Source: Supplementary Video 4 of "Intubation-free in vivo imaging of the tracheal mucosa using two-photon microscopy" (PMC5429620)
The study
The authors built a window that holds the surgically exposed trachea of an anaesthetised, spontaneously breathing mouse still from the sides, without a tube inside it, and film the airway lining by two-photon microscopy, comparing this with an older setup that uses a tube.

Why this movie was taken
It records intraepithelial dendritic cells (IE-DCs), immune sentinel cells of the tracheal epithelium, in the intubation-free setup. The mouse is a CD11c-EYFP reporter; EYFP-positive dendritic cells are yellow. Cyan is second-harmonic generation signal, which needs no added label; the paper does not name the structure giving it here. White arrows in the first frame mark IE-DCs; other yellow cells are not individually identified. The large panel is the XY view, the right panel YZ and the bottom panel XZ of the same volume. The printed clock (hh:mm:ss) runs from 0 to 1 h 38 min over 99 frames, about 1 min per frame. Scale bar 130 µm.

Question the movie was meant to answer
How do the shape, extensions and position of IE-DCs behave over time in a trachea without a tube?

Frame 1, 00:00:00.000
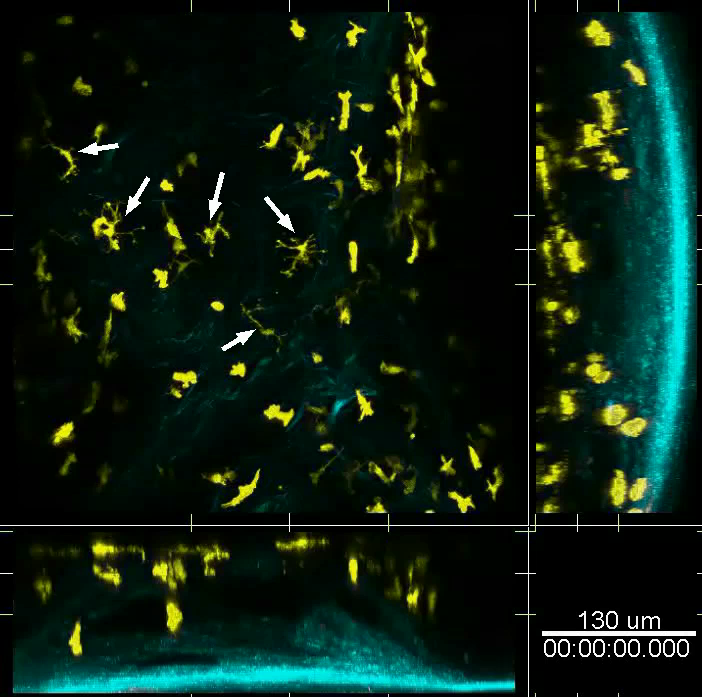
The tracheal mucosa is a thin barrier: an epithelium facing the airway, resting on connective tissue, with dendritic cells (DCs) distributed through it. In earlier mouse trachea imaging, DC processes extended and retracted over minutes beneath the epithelium but did not reach into the airway lumen, so these cells probably meet antigen that has already crossed the lining (PMC4366375). This reporter marks cells with an active CD11c promoter, but EYFP alone does not separate DC subsets from some macrophages.

At the start, the arrowed IE-DCs have branched forms, with several thin processes radiating from a small body; the star-shaped cell near the centre of the tissue spans roughly 40 µm. In side view, cells at matching positions lie flat in the layer farthest from the strong second-harmonic band, which suggests they spread within the plane of the epithelium, probably near its base, with the lumen beyond them. The band itself is probably fibrillar collagen of the outer wall, a common second-harmonic source. Between these layers sit rounder or elongated EYFP-positive cells with few processes, perhaps DCs or macrophages of the underlying tissue.

The experiment asks whether IE-DCs hold their positions and shapes, or move and remodel their processes, when no tube can disturb the airway. The fine processes are resolved, so the tissue is steady enough to follow them, but one frame cannot show whether any cell is moving.

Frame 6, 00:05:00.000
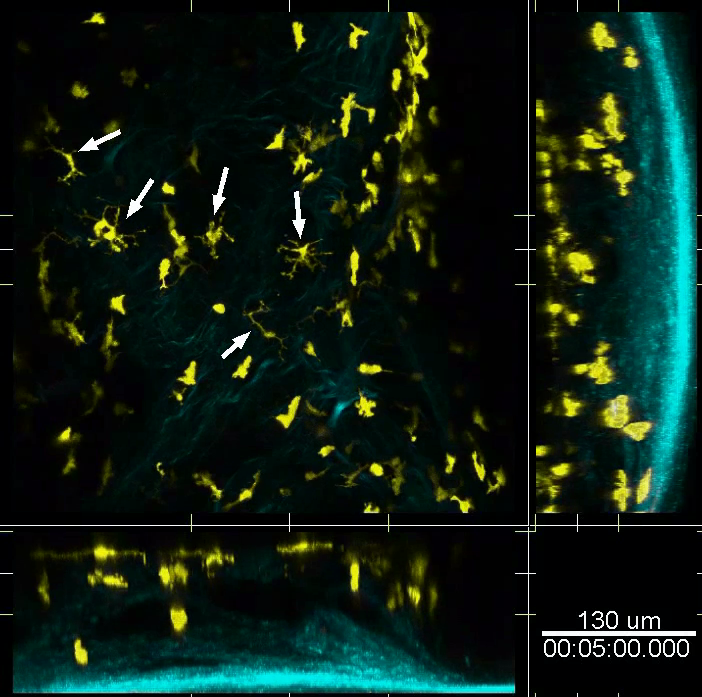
The arrowed IE-DCs stay anchored, while many compact EYFP-positive cells around them change shape. Over five minutes, the arrowed bodies keep their places relative to one another, and the central star-shaped cell keeps its radial form although the outline of its arms changes slightly. Its body therefore holds still while the processes probably adjust by local actin assembly and retraction. Some arms, including those of the lowest arrowed cell, look more complete now, but second-harmonic fibres have also become clearer in the same view, so a small depth shift could reveal processes that already existed.

The compact cells behave differently. Several below the arrowed group turn from broad blocks into elongated or angular shapes, with their centres moving only a few micrometres. Because neighbours change in different ways, tissue drift alone cannot explain this; it suggests active cortical remodelling, perhaps by DCs or macrophages probing the connective tissue. No clear long-distance migration is visible yet.

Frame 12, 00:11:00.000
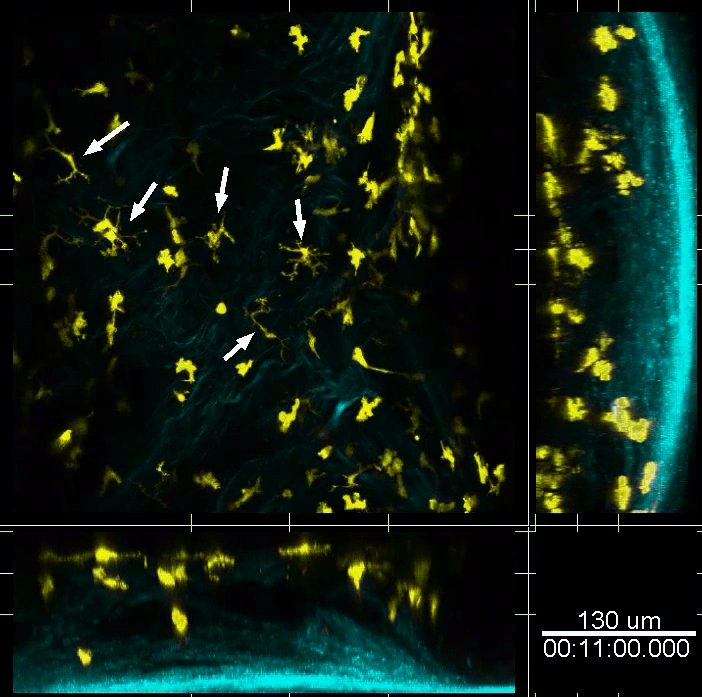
The deeper EYFP-positive cells now relocate as well as reshape, while the arrowed IE-DCs stay put. Below and beside the lowest arrowed IE-DC, one compact cell moves about 17 µm in six minutes and draws out a thin strand roughly 50 µm long. The strand points back the way the body came and ends at a faint spot that has not moved since the start, so it is probably a rear attachment stretched behind an advancing cell rather than a new arm. Actomyosin contraction and protrusion at the opposite pole probably drive this, perhaps along a gap in the matrix.

Near the cell-rich margin, a dumbbell-shaped signal separates into two bodies about 30 µm apart; two touching cells parting is likelier than division, since no mitotic rounding is seen. Another elongated cell abruptly becomes short and spiky in the last minute.

The arrowed IE-DCs shift only about 2 µm. Their main arms persist, but tips change, and the lowest cell's upper branches look more elaborate, consistent with slow process remodelling around a fixed body.

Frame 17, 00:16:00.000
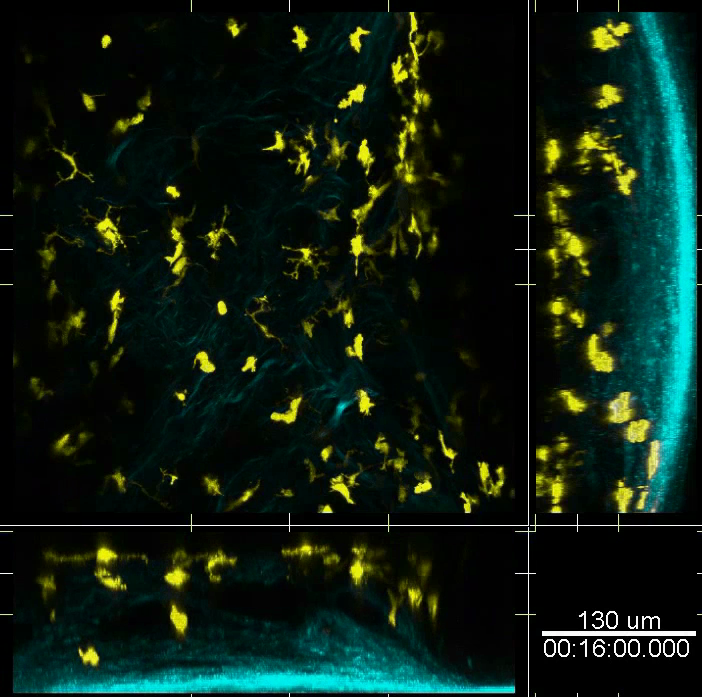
The compact EYFP-positive cells cycle through extension, retraction and short displacement, and one of the marked IE-DCs has begun to move its body. The cell with the 50 µm strand loses its far attachment between 00:12 and 00:13, and the strand shortens into the body over about two minutes, leaving it compact and folded. This fits a stretched rear that lost adhesion and was pulled in by actomyosin contraction, although part of the tip may also have left the imaged depth.

Another compact cell, below the IE-DC group, moves about 15 µm, mostly in the first two minutes, then slows and rounds up. A small neighbour stays put, so this is cell movement rather than tissue drift, and it looks stop-and-go.

Four IE-DC bodies keep their places and main arms while their tips vary. In the lowest arrowed IE-DC, the forked lower branch fades from about 00:14, and the body starts to slide along its long process toward the branched upper end, some 4-5 µm by now, so residence in this layer is not complete immobility.

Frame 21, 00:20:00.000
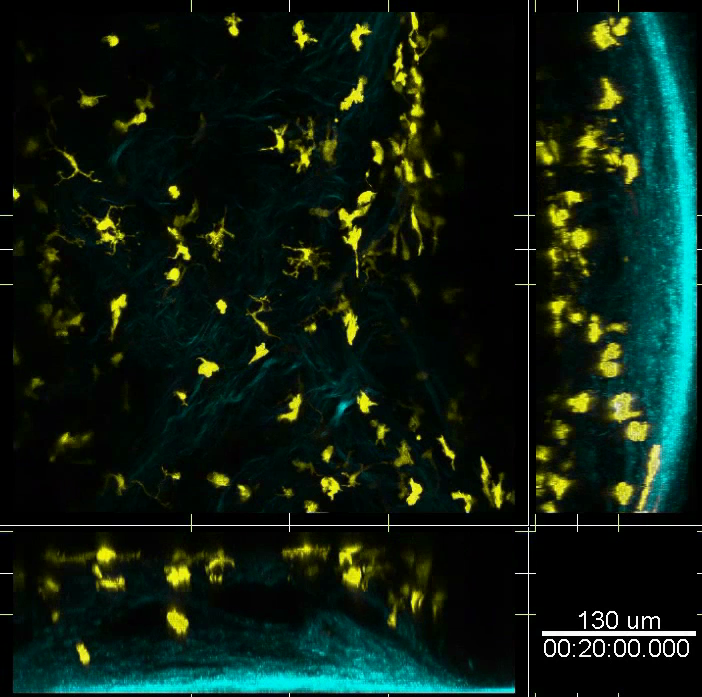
The compact EYFP-positive cells are now crawling in different directions, and the lowest arrowed IE-DC is sliding its own body along a process. Below the IE-DC group, the cell that shed its tail first rounds up and bends, then elongates and moves roughly 15 µm in about two minutes, ending against or over a neighbour. This sequence suggests a pause and repolarisation before actin-driven advance; overlap in the view does not prove contact. A second cell moves about 12 µm toward the lowest IE-DC, becoming angular, while a nearby larger cell barely shifts, so the tissue is not simply sliding.

Near the cell-rich margin, a tailed cell shifts its body some 5-10 µm toward its neighbours while the tail tip stays in place. The tail is therefore probably an adherent rear stretching behind the body, like the strand released earlier.

The other IE-DCs keep their star shapes and sites. The lowest IE-DC's body now lies about 10 µm from where it started, closer to its upper branches, and its lower branch has shrunk to a short taper. Because neighbouring IE-DCs do not share the shift, drift or a change of depth is unlikely; the nucleus and cytoplasm are probably moving along an existing arm while the rear branch retracts.

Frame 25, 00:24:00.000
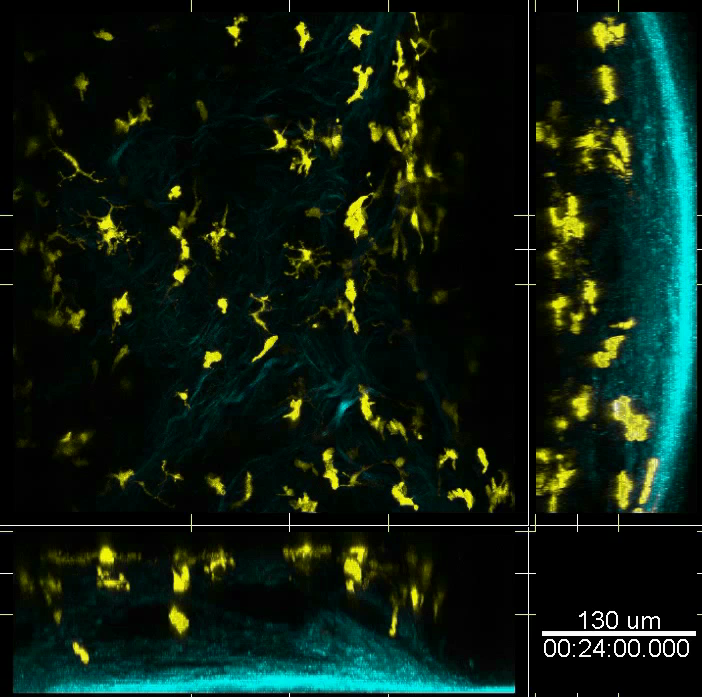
The tailed cell near the cell-rich margin now completes its move: its rear lets go and the cell draws up against its neighbours. The tail persists for two minutes, then disappears within the next minute as the body shifts roughly 10-15 µm toward the pair ahead, leaving a compact cluster. This supports the earlier reading of an adherent rear; loss of adhesion followed by actomyosin contraction would explain the abrupt release. The cells abut or overlap, but in side view the cluster still has lobes at different depths, so fusion is not implied.

Below it, the crawler that reached its neighbour earlier appears to pass over or under it: the merged signal lengthens, and by 00:24 two bodies are joined by a narrow neck, the leading one about 30 µm ahead of the crawler's earlier position and heading toward the cluster. A shared attractant is possible, but two cells are weak evidence. The motile cell beneath the lowest IE-DC stretches toward that IE-DC's lower taper, then partly shortens, perhaps a brief probe.

The lowest IE-DC keeps sliding its body toward its upper branches, now some 16 µm from its start, at roughly 1.5 µm per minute, far slower than the compact cells. The other marked IE-DCs hold their sites.

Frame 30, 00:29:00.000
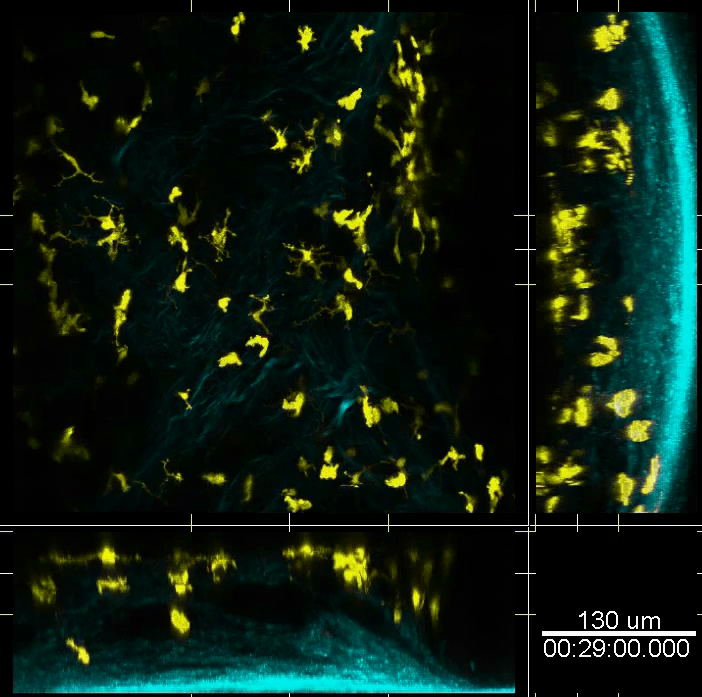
The compact cluster near the cell-rich margin now opens out again, so the cells brought together there were not locked into a stable aggregate. It stays dense for about two minutes, then over the next three it becomes forked, with an arm reaching some 15 µm toward the central star-shaped IE-DC. Actin-driven spreading of one or more members probably produces this.

Just below, the two bodies joined by a neck part by roughly 10 µm and are also distinct in side view. The trailing one stays where the slower neighbour had been, which supports the reading that the crawler simply passed it.

Beneath the lowest arrowed IE-DC, the motile rod curls into a hook, while a neighbour elongates, then shortens, advancing about 15 µm and nearly closing the gap between them. Mutual attraction or chance encounter could explain this.

The lowest IE-DC's body finishes its slide by about 00:27, some 20 µm from where it began, and settles just below its upper branches. The other arrowed IE-DCs keep their bodies and main arms, so roaming at several micrometres per minute and slow, occasional repositioning of an IE-DC remain separate behaviours in the same mucosa.

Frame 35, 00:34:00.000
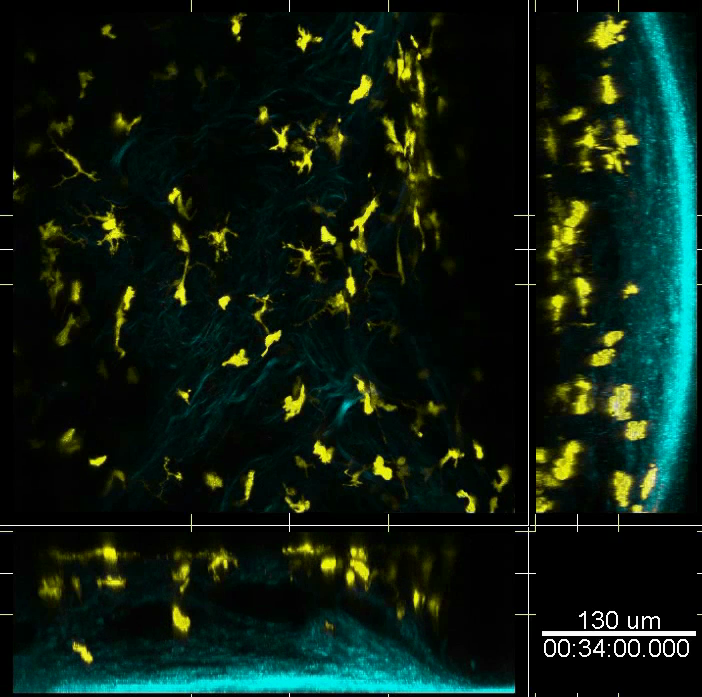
The compact cells continue to meet and part while the IE-DCs stay put. Near the cell-rich margin, the fork splits within about two minutes into a compact body and an elongated one. By the end they lie about 30 µm apart and are also separate in side view, with the compact one close to the central star-shaped IE-DC. The arm I attributed to spreading was therefore probably a cell crawling out of the cluster.

Beneath the lowest IE-DC, the hooked cell straightens as its neighbour extends toward it. They touch or overlap for one to two minutes, then part by roughly 10 µm. If they touched, adhesion was brief; chance crossing remains as plausible as signalling.

Farther to the side, another compact cell moves about 13 µm from its neighbour while a thin strand still spans the gap. It is probably a stretched rear, though a tether between the cells is possible.

The central and lowest IE-DCs keep their bodies and main arms despite this nearby traffic.

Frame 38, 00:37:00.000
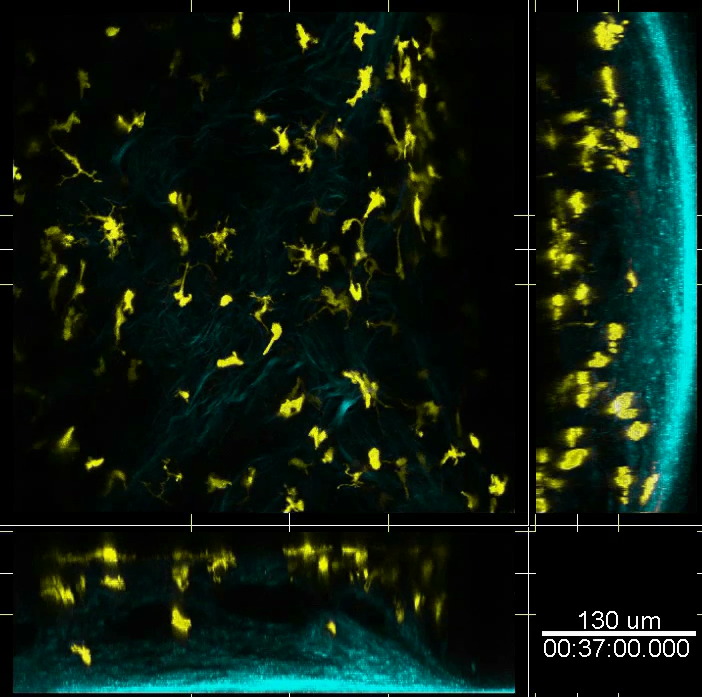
The compact cell leaving the former cluster now moves in beside the central star-shaped IE-DC, which keeps its site. The compact cell travels about 20 µm in three minutes and is still speeding up, from about 5 to 9 µm per minute, so it has not stopped at the IE-DC. The two appear to touch in plan view, but in side view the compact cell stays about 13 µm farther from the presumed lumen, so it may simply lie beneath the IE-DC's arms.

Its former partner thins over the same minutes: one lobe gathers into a compact body, leaving a fine, hooked strand with a swollen tip. This is probably cytoplasm drawn out during actomyosin contraction, although an overlapping second cell could be uncovered instead.

The strand that bridged two cells farther to the side no longer clearly reaches its neighbour, which favours a releasing tail over a lasting tether, unless it left the imaged depth. Beneath the lowest IE-DC, the pair that met also remain apart. The IE-DCs' main arms persist throughout.

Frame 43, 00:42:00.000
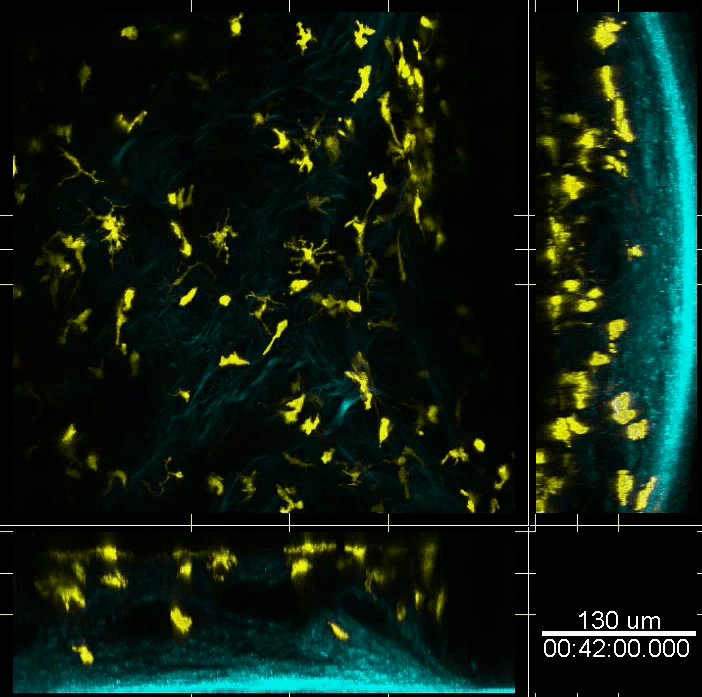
A compact EYFP-positive cell now crawls past the central star-shaped IE-DC, and the IE-DC neither follows nor gives way. The compact cell leaves its side and covers about 30 µm in five minutes, averaging 6-7 µm per minute but in uneven bursts of about 3 to 11. That is brisker than the 3.7 µm per minute mean of dermal DCs crawling in resting mouse skin, where the epidermal Langerhans cells stay sessile (PMC2583051). Its path curves, and in side view it stays deeper than the IE-DC, which strengthens the reading that it travels beneath the arms rather than engaging them. With the crawler gone, the IE-DC's radial arms look intact.

The hooked strand near the cell-rich margin needs revising: its swollen end gathers within about three minutes into a second compact body, roughly 40 µm from the first. It was therefore probably a separate cell, not just drawn-out cytoplasm, although a fine strand still runs between the bodies.

Beneath the lowest IE-DC, the rod elongates but stays apart from its neighbour. The marked IE-DCs' main arms persist, so residence and roaming appear separated by depth here as well as by behaviour.

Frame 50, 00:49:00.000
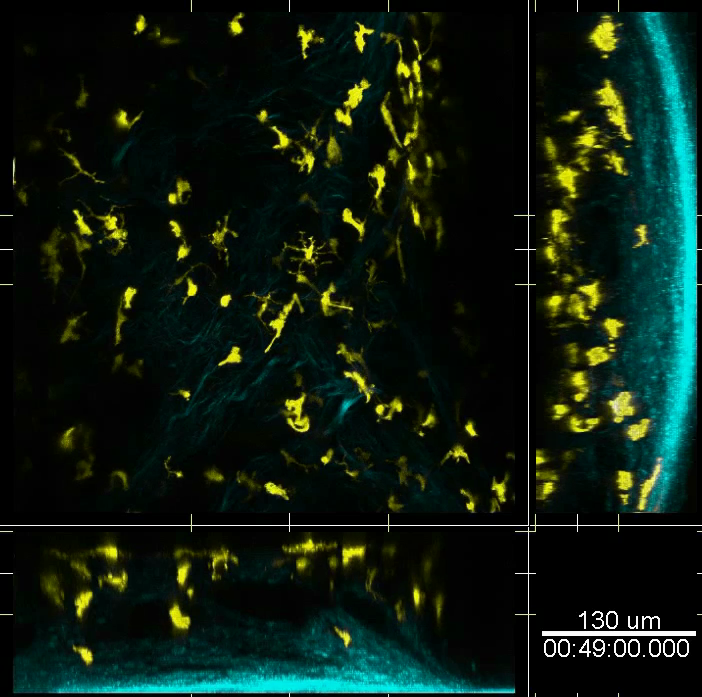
The compact EYFP-positive cells keep crawling and folding in place, while the IE-DCs stay at their sites. To the side of and below the central star-shaped IE-DC, one cell shifts its bright body about 20 µm, mostly in the later minutes. It leaves a thin extension reaching back to where the body began and finishes three-armed, which fits forward polarisation with the rear still attached.

The cell that passed beneath the central IE-DC appears to move on to the rod below, and both end as one branched streak about 50 µm long. Two overlapping cells are likelier than one cell elongating, but this view cannot settle it.

Near the cell-rich margin, the lower of the strand-linked pair stretches away, then draws back into a compact body. By the end the strand is no longer visible, which argues against a lasting tether.

Farther below, another cell curls into a hook and U-shape while advancing roughly 18 µm, perhaps steering around matrix. The central IE-DC keeps its radial arms.

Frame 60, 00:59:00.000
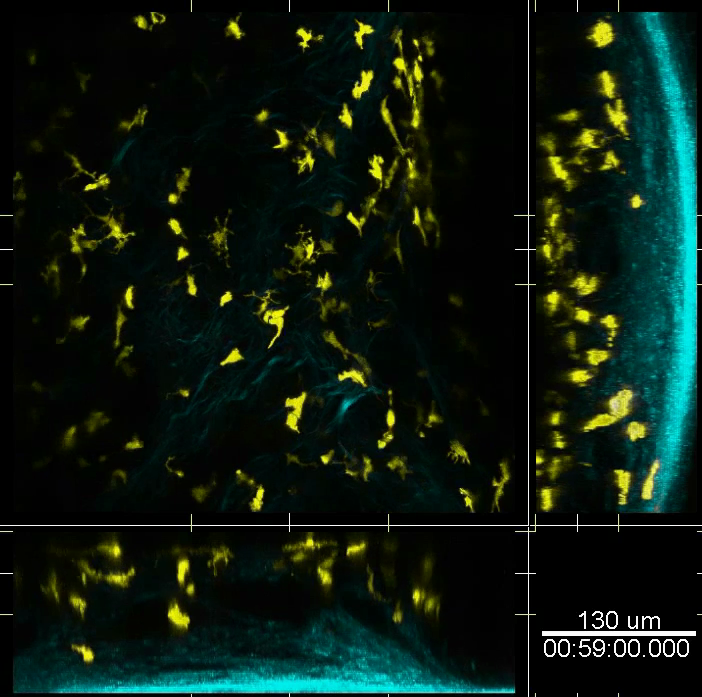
The central star-shaped IE-DC now rebuilds its arms while its body keeps its site, the clearest probing by a resident so far. From about 00:52 a long, bent arm grows away from the body on one side, lower arms lengthen and fork on the opposite side, and the body itself becomes elongated, so the even star of the first 45 minutes is gone. Neighbouring IE-DCs do not change together in this way, so a depth shift alone cannot explain it; a dim, deeper visitor beneath the arms blurs part of the outline. Local actin growth and retraction would do this.

The roaming cells move through several depths. A compact cell beside a branched IE-DC, far to the side, waits a few minutes, then crawls about 35 µm in the next six or seven to lie along an arm of the outermost arrowed IE-DC. A deeper cell, in the matrix next to the second-harmonic band, shifts roughly 25 µm by 56 min and then stops, so motility is not limited to the layer just under the epithelium. Near the fibre bundle, a curled cell first gathers up, then draws out within about four minutes into a beaded spindle some 45 µm long, perhaps squeezing along a narrow gap.

The branched streak shortens to about 30 µm in the last two minutes, which still does not settle whether it is one cell or two.

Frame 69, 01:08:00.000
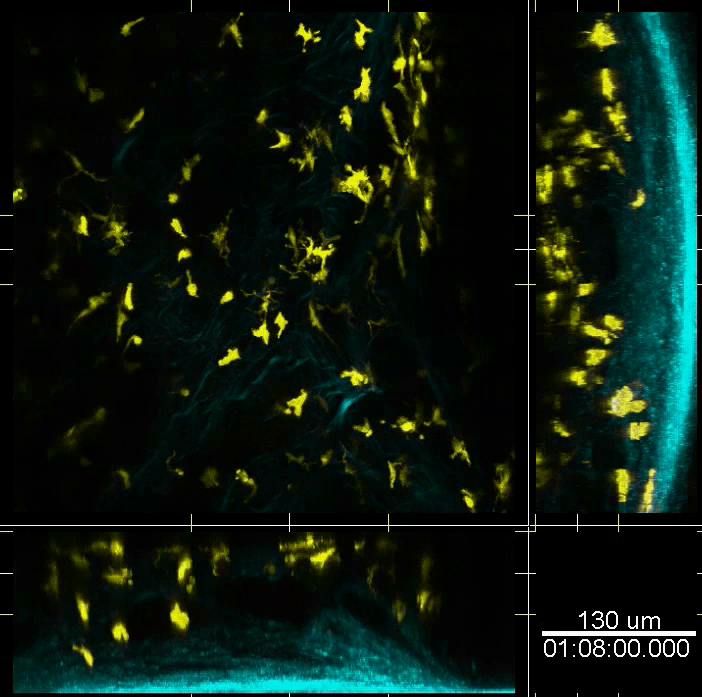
The roaming EYFP-positive cells converge, part and turn, and one now crosses the central IE-DC, which keeps its site. Near the cell-rich margin, a V-shaped cell stretches toward its neighbours within three minutes, and their signals then merge into a ruffled mass about 30 µm across. This is probably two or more spreading cells in close contact; overlap alone does not show fusion.

The streak below the lowest IE-DC separates by 64 min into two bodies, about 15 µm apart at the end, which supports the earlier reading of two overlapping cells. The beaded spindle near the fibre bundle shortens, branches, gathers up, then extends sideways, as though building a new actin-driven front.

A compact cell climbs toward the central IE-DC from 01:01 and lies across its body by 01:06, stretched sideways. In side view its bright mass now adjoins the IE-DC's own layer, so roaming and residence are not strictly separated by depth; contact is possible here, though not proven. Around it the IE-DC's newly lengthened lower arm persists, reaching about 30 µm from the body. Far to the side, the compact visitor has faded from beside the outermost arrowed IE-DC, whose long processes remain.

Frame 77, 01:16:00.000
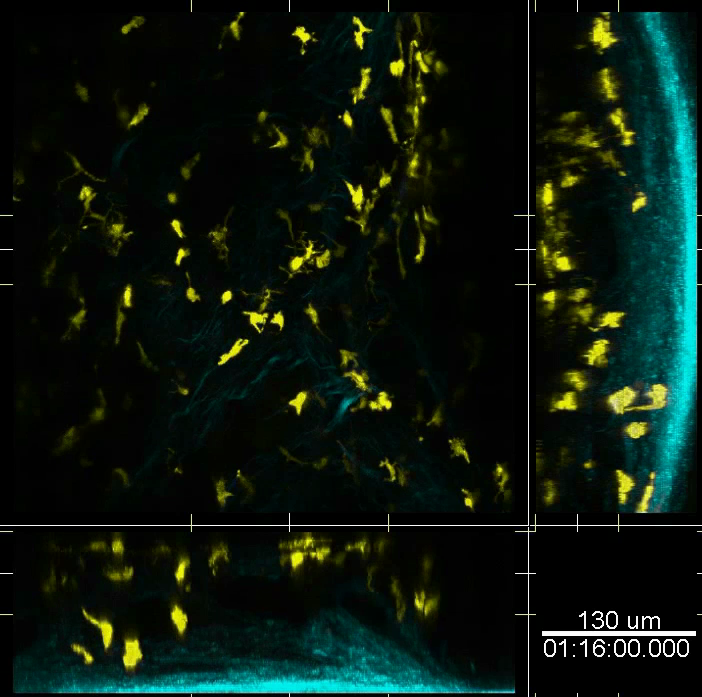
The EYFP-positive roaming cells now move in depth as well as sideways. In side view, a cell in the deep matrix extends an arm roughly 30 µm toward the second-harmonic band; over the interval the arm thins and its far end swells, leaving two lobes joined by a strand. This probably reflects one cell moving its bulk along a protrusion, though a second cell could contribute. Plan view misses most of this, so some earlier disappearances may be descents.

Beneath the central star-shaped IE-DC's arms, the bright body shifts about 25 µm to the opposite side while star-like arms remain around it. This favours a visitor squeezing past a resident, although IE-DC remodelling remains possible.

Near the cell-rich margin, the ruffled mass extends a curved loop, then opens into a compact body and thinner pieces, which argues against fusion. Beside the fibre bundle, another cell crawls some 25-30 µm to join its neighbours while staying shallow.

